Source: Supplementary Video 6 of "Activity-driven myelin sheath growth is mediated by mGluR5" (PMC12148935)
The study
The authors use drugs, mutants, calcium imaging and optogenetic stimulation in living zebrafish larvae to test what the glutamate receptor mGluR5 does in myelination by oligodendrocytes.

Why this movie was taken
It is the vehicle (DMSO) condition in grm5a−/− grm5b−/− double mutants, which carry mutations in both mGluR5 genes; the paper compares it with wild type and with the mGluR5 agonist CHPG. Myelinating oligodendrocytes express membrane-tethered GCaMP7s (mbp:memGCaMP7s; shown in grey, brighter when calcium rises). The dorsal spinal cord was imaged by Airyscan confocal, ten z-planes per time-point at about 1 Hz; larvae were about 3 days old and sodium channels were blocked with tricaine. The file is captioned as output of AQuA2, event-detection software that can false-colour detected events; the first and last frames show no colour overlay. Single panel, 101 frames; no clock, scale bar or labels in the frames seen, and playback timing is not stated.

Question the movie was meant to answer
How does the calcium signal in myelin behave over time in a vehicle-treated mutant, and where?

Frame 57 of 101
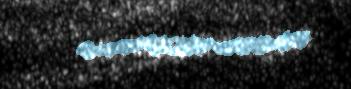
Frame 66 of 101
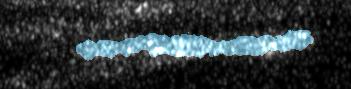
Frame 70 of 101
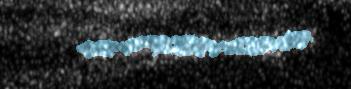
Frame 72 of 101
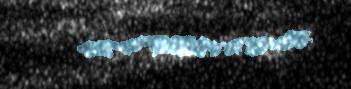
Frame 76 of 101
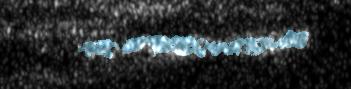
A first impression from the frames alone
A second membrane shows a slow, unmarked calcium rise that peaks as the main band recovers. This strip is barely distinct early on. It becomes a clear line by frames 75-92 and is easing but still raised at frame 101, without any event mark. The notes measured roughly a doubling by frames 82-88, about 30 s after the main peak if frames are 1 s apart. The part beyond the band rose at least as early as the part beside it, so simple contact spread is not supported. It may be a second sheath driven by the same cell, by a released signal or by a common slow input. Such slow rises may be missed by the detection used, which would bias event counts. The background to the left of the band looks darker late on, so a local change in focus is not fully excluded.

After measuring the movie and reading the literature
A neighbouring myelin sheath brightens late and unmarked
In one recording, while one myelin sheath in a living fish larva goes through a calcium rise that the software marks, the membrane strip next to it about doubles in brightness, peaks some 30 frames later and stays raised, with no mark on the part that could be checked.

Said first: three tests that would settle this could not be run. There were no separate z-planes, no calcium-insensitive marker and no labelled parent cell. AQuA2 was not rerun either.

The marked event fills one myelin sheath and peaks at frame 57. The first reader saw a fainter strip by its left end brighten later without a mark. In this one clip that is correct. The raw file of the same recording lines up with it. There the strip is flat for about 50 frames, then climbs to a peak at frame 87, about twice its background-subtracted baseline, and is still 1.7-fold raised at the end. Its relative rise is at least as large as the marked sheath's. The part checked, about half of its visible length, has no coloured pixel.

Focus is the main worry. Against it, a membrane touching the strip's lower edge stays near its starting level and the strip keeps its place. For it, the strip narrows by about 12%, the image shifts slightly late on, and the membrane above, the lower sheath and the dark area drift gently upward. A calcium rise is the better account, at about 85%. Spill from the band does not fit: the strip climbs while the band falls.

Two parts of the first reading fail or narrow. The far part does not demonstrably rise first: the half-rise difference is 1 frame, interval -8 to 6. Nor is the rise slower than the marked event; both take about 37 frames. So slowness alone does not explain the missing mark.

Of three independent clips, one is a loose match. In the CHPG-treated mutant, an adjacent segment peaks at frame 82 after the event at 44, but it had partly risen with that event, and a fifth of it is coloured. Neither wild-type clip shows it. No genotype claim follows.

Fig. 4b' shows the strip as an uncoloured grey sheath, placed there by scaling. Whether detection missed it or it was filtered is unknown. Chance overlap of two unrelated events is the simplest account of the timing; a shared parent cell is possible; a signal between sheaths has no direct support. The paper counts events singly and gives no timing between sheaths in what I read. Sheath transients of varied duration are known; Baraban 2018 was not opened. The practical point is modest: in one example clip, a large rise appears to have gone uncounted.

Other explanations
The first three plus the best reading add to 100%.
1. Focus or drift, about 10%. For: narrowing, late shifts, gentle rises above the strip, in the lower sheath and in the dark area. Against: the touching membrane stays near 25 and the top strip returns to its start.
2. Light spill or contact spread from the band, about 3%. Against: the strip rises while the band falls and rises as much 55 px or more from the band's end. The dark gap, which shows what spill looks like, gains about 3 levels and peaks at 56 with the band.
3. Display scaling or bleaching, about 2%. Against: background flat, and the same peak in two differently coloured files.
Separate question, why no mark (about 25% for filtered or hidden rather than undetected): the reporting summary excludes transients leaving the field or starting outside it, but the sheath's left end appears to lie inside the full field. The rise had not ended when the clip did. Slowness is a poor reason, since an equally slow event was marked.

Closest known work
Nearest opened: PMC12148935 (source; main passages and figures opened). Same: calcium transients filling a sheath in the same mutants under tricaine. Left as new: one unmarked neighbour with a delayed peak in one of its own example clips.
PMC11151195 (passages opened): spontaneous oligodendrocyte events independent of action potentials, traces from several processes of single cells; no delayed neighbour pair in the passages seen.
PMC10767123 (passages opened): calcium signalling and sheath extension; no lag between sheaths in the passages seen.
PMC8592894 (passages opened): review; sheath transients of different duration and frequency, citing Baraban 2018 and Krasnow 2018.
PMC5742537 (Baraban 2018; not opened, id from PMC8592894): the likeliest place for a prior report; untested lead. Krasnow 2018 and Battefeld 2019 not found by search and not read.

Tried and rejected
- Far-first travel along the strip: half-rise difference spans zero. Segment onsets range from 39 to 52 with wide or overlapping intervals.
- Gaussian fits for x55-100 failed before frame 51 because another membrane lies beneath; early values not used.
- Spill, scaling and bleaching: rejected by control regions.
- Wild-type clips: Video 3 rises all peak at frames 22-25 with its event; Video 1 neighbours fall or barely change.
- A mutant-only claim: dropped; four hand-picked clips cannot carry it.

